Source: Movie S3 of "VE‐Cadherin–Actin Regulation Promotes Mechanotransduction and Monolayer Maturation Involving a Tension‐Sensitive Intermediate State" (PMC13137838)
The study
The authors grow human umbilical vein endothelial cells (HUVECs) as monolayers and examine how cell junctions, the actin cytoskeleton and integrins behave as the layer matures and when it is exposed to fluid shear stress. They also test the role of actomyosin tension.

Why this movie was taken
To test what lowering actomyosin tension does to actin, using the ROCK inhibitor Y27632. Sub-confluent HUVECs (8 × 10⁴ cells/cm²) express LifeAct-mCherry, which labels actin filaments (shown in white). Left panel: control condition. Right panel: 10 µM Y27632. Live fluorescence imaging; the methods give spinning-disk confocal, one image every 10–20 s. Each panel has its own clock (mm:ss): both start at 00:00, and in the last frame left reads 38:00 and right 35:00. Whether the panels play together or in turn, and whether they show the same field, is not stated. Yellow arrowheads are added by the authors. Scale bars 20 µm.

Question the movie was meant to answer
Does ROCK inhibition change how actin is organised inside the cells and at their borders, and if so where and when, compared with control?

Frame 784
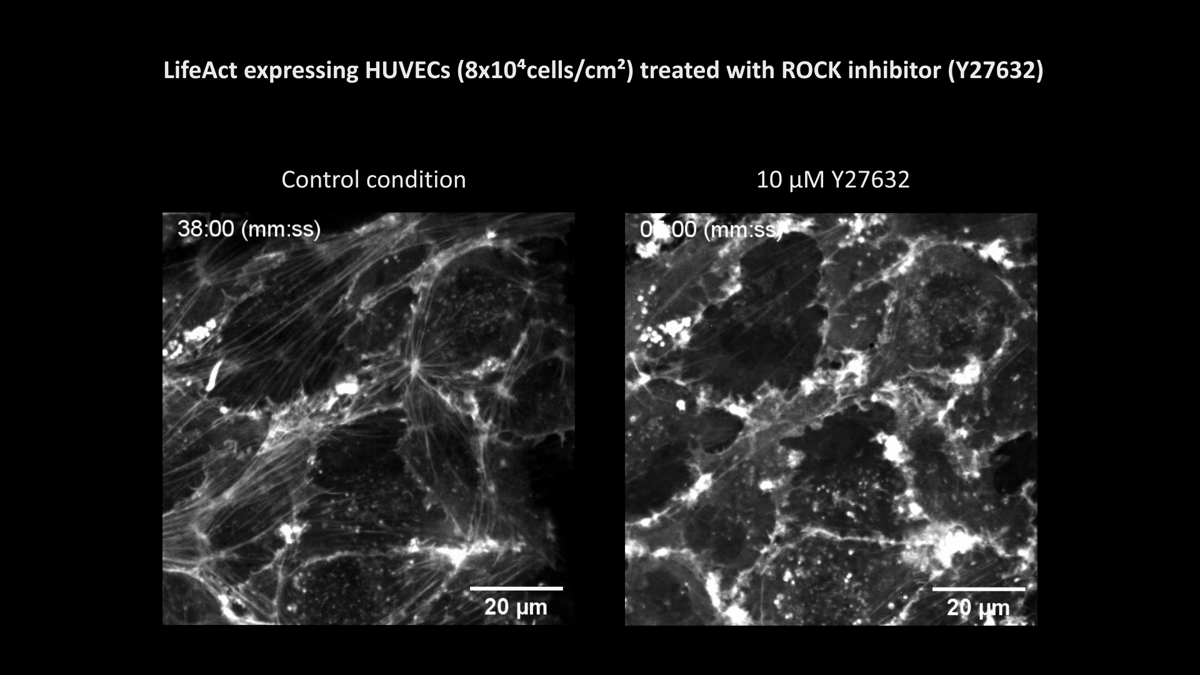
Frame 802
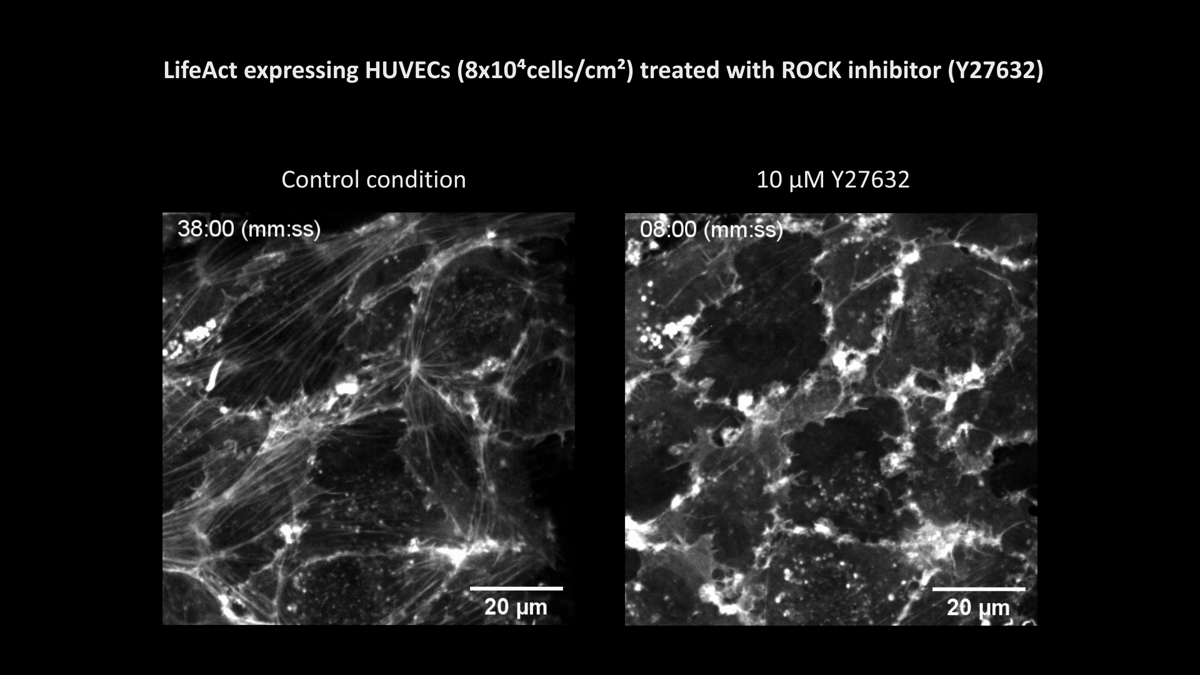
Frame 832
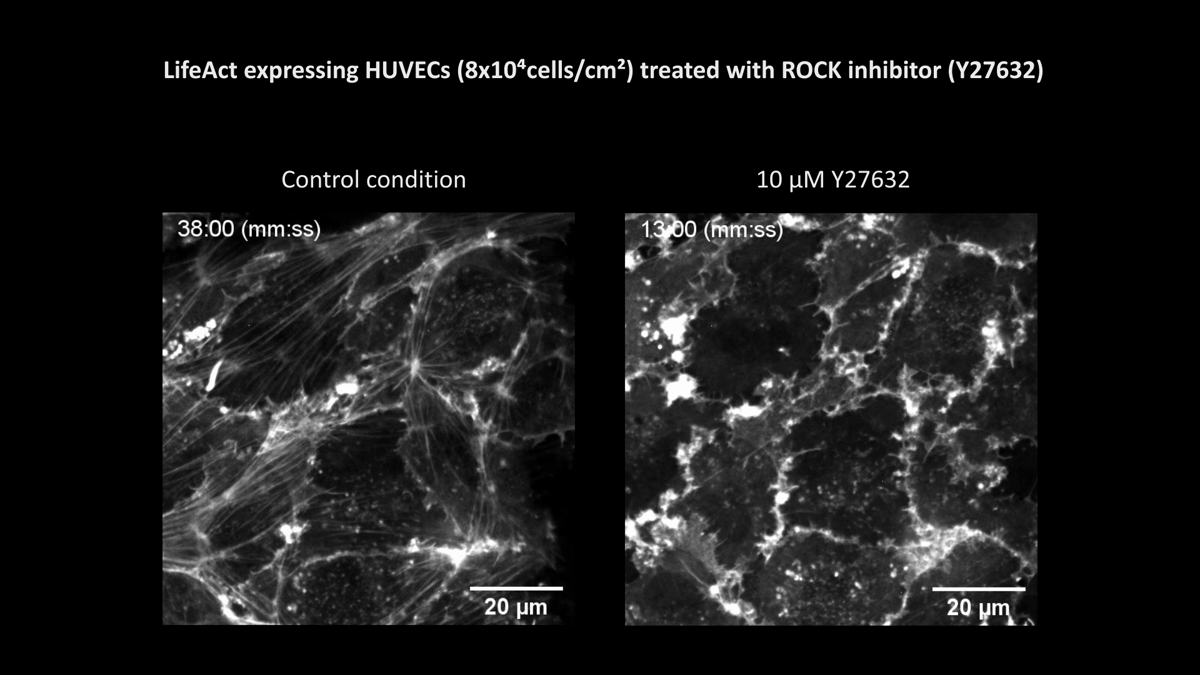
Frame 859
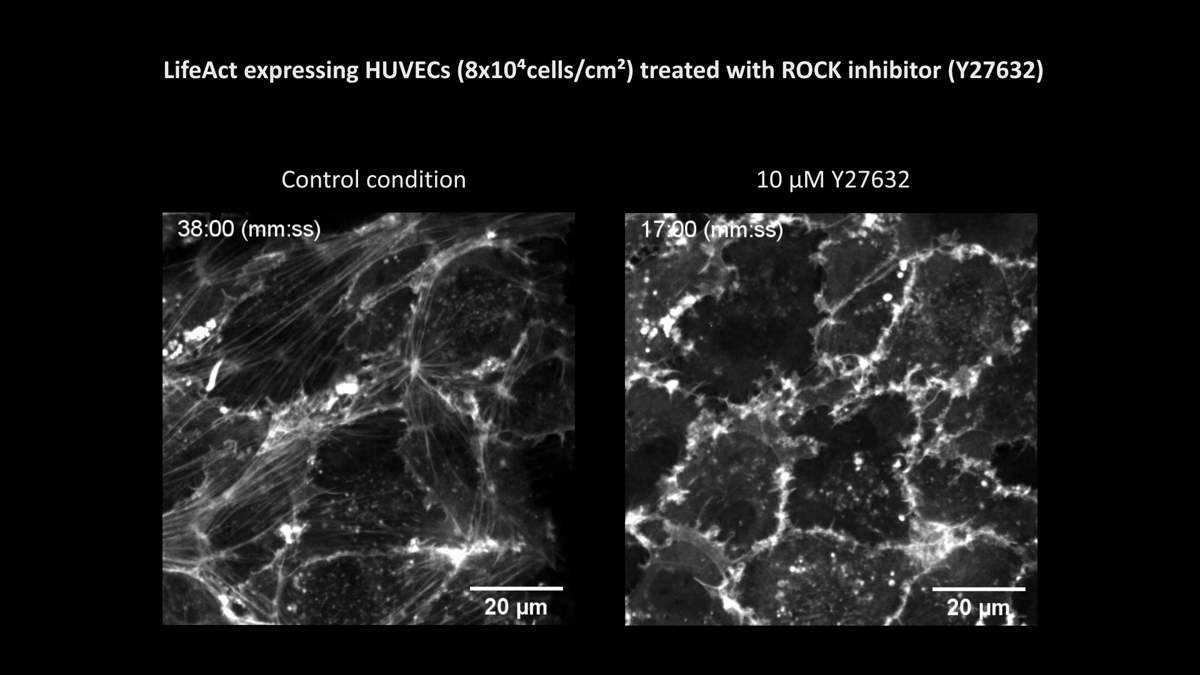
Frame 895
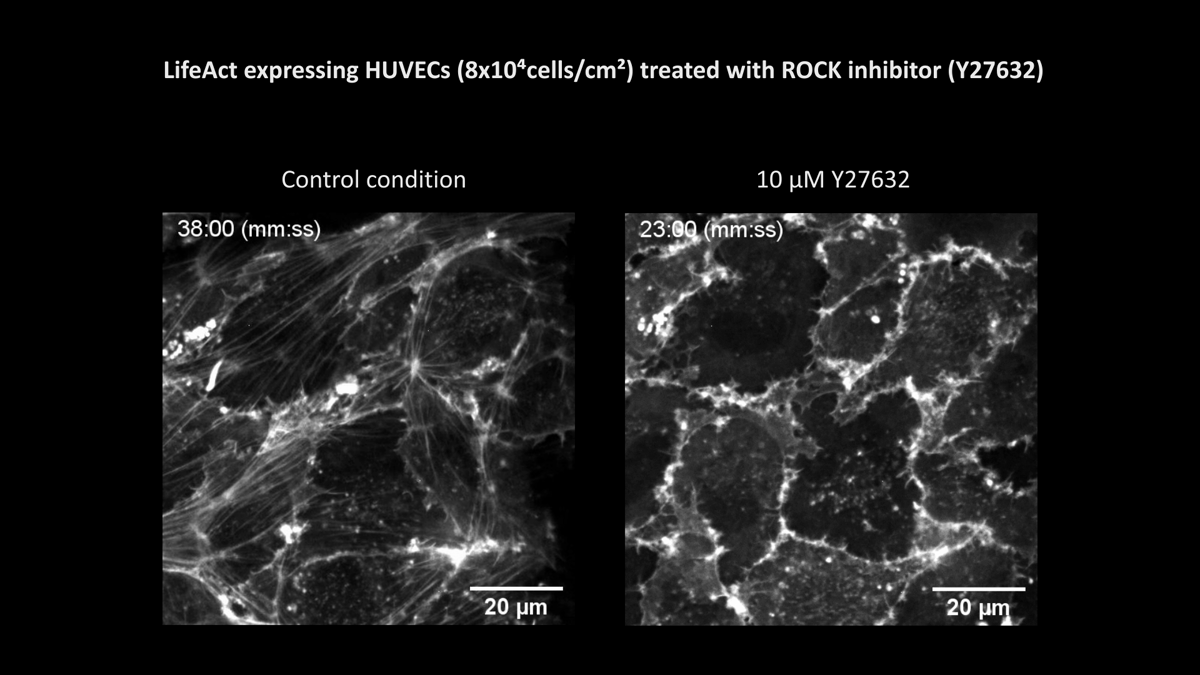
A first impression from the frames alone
Overlapping ruffles resolve into straight, beaded border actin lines with little stress-fibre support. Seen: the central cell's right border carries broad patches that the notes follow breaking up by 10:00 and forming a nearly straight beaded line by 12:00; the left border changes from scattered foci to a fringed line by 13:00 to 15:00. Known: straight junctional actin is often attributed to mature, mechanically balanced contacts, and junction-associated lamellipodia can renew VE-cadherin adhesions. Inference: withdrawal of overlapping lamellipodia may leave actin at renewed adhesions, so linear borders can be built by protrusion and retraction rather than strong pull. Residual tension and stacked membrane are alternatives.

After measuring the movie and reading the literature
Ruffling cell borders briefly tidy into lines
After a drug relaxes vessel-lining cells, one border clearly goes from thick ruffles to a narrower actin line at about 11-15 minutes, but only some borders do so, the straightness is brief, and the source paper already shows ruffling followed by border actin.

The decisive tests for this finding cannot be run: no VE-cadherin is imaged with this actin, and no border is cut under the drug. The one local test available failed at the main border.

When endothelial cells lose ROCK activity, contractile stress fibres come apart and borders ruffle. In 2 of 2 cells measured, fibre coherency fell from about 0.6 to 0.3-0.5 within 15 minutes, while control stayed near 0.5-0.6. The finding says that ruffles on the central cell then resolve into straight, beaded lines.

At the right border this is partly so. From 5-10 to 11-15 minutes its width drops from 3.0 to 2.5 µm and its thick patches disappear. 'Beaded' is the wrong direction, as the line becomes more even. 'Straight' is a path ratio of 1.11 going to 1.09, then 1.13 afterwards. At the left border a veil visibly becomes a fringed line, but neither width nor straightness changes beyond scatter, and the line fades by the end. Across seven borders of the field, two narrow, one widens and four are unresolved; one becomes straighter. The borders thus respond unequally, and the first reader's example is the clearest one.

Does retraction of ruffles build the line? If so, places that ruffled more should later hold more line actin. This held at all thresholds in 2 of 7 borders, including the left one, where a slightly different time window made it depend on threshold. At the right border there was no relation. A border that simply stays put would also give a positive match. One image a minute is too slow to follow a ruffle, since successive bright masks overlap by only 0.25-0.44. Relief from fibre pull, or a quiet spell in continuing ruffle cycles, fits as well.

The source paper has drawn the sequence from this recording: more lamellipodia at 3 minutes, fibre loss, and 'subsequent formation of junctional actin' at 35 minutes. It also reports that segments of the same junction differ, some linear and some ruffling, which matches the uneven count here. The group's review gives the retraction mechanism for VE-cadherin. Linear junctions under Y-27632 are known in TNF-treated HUVEC, while curved, invaginated junctions were found after an hour of the drug. Published laser cuts compare static and sheared cells only.

What is left as new is minute-scale timing at one border. Two-colour imaging every few seconds, Arp2/3 block after the lines form, and laser cutting under Y27632 would settle the mechanism.

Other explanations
1. Retraction of ruffles builds the line locally (reader's mechanism): about 20% as main cause. For: order in time at the right border; published JAIL retraction clustering VE-cadherin into junctions; row test positive at the left border (rho 0.61/0.53/0.41, shift p <0.01). Against: the right border shows no match (rho 0.05-0.12, p 0.39-0.48; 0.00-0.07); only 2 of 7 borders pass at all thresholds (rho is positive in 7 of 7, but a border that merely stays put gives that); with a slightly different late window the left result depended on threshold (p <0.01, 0.05, 0.17); the lower border had a line from 0 min.
2. Loss of stress-fibre pull lets junctions become continuous, ruffles not required: about 40%. For: fibre loss comes first; Y-27632 made junctions linear in TNF-treated HUVEC. Against: does not itself explain ruffling; same group earlier found curved, invaginated junctions after Y27632.
3. Ongoing ruffle cycling sampled once a minute, with 11-15 min a quiet spell at the chosen border: about 40%. For: 2 of 7 borders narrow and 1 widens, straightness is lost, left line fades. Against: the right line's evenness lasts (CV 0.24 at 16-35 min).
4. Residual tension or stacked membrane: not testable; published laser cuts are static versus shear only.
5. Focus or display artefact: under 10%; interior puncta stay sharp and borders change independently.
Rivals 1-3 can act together, and all fit the general account.

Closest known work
Nearest: PMC13137838 (source, opened): same movie, same order, ruffles then junctional actin, with mixed segments. Left as new: only minute-scale timing at one clear border (right), which is descriptive.
PMC7815704 (opened, passages): JAIL overlap the neighbour, form VE-cadherin plaques, retract, and plaques cluster into junctions. This is the proposed mechanism; not about straight actin under ROCK inhibition.
PMC2845098 (opened, passages): Y-27632 replaces discontinuous by linear junctions in TNF-treated HUVEC; fixed cells, no ruffle stage.
PMC5738342 (opened, passages): Y27632 for 1 h gives curved, invaginated junctions and longer borders; counts against lasting straightness.
PMC6119192 (opened for ROCK/Arp2/3 terms; abstract read): new junction forms at the lamellipodium front and merges; in vivo.
PMC4320108 (opened, passages): local lamellipodia in HUVEC barrier; ROCK only as background in passages read.
PMC12454053 (opened for ROCK terms; abstract read): VE-cadherin linearisation after MLC dephosphorylation with TNF.
PMC3890345 (original JAIL paper): not readable.

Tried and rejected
Beading: right line becomes more even (CV 0.40 to 0.27). Lasting straightness: rejected. Field-wide narrowing at 11-15 min: rejected, 2 of 7 narrower and 1 of 7 wider. Local ruffle-to-line matching: fails at right; passes at left and top cell's bottom border; the latter is a border that stays put, so its high rho (0.86-0.89) may be only persistence. The early and late windows also include standing border actin, so even a pass is weak. Control straightness: the box there covers a moving border and open gap, so it is not a fair baseline. Control is probably the same field before drug (correlation 0.61 at 476 px shift), not a parallel culture; my control boxes used 464 px, a small offset for interior coherency. Boxes are fixed while borders drift, and author arrowheads enter the left and right boxes from about 27 min, so the late (16-35 min) values there may be slightly affected; the 5-15 min comparison is free of them. First clock crop missed the numerals and was redone.

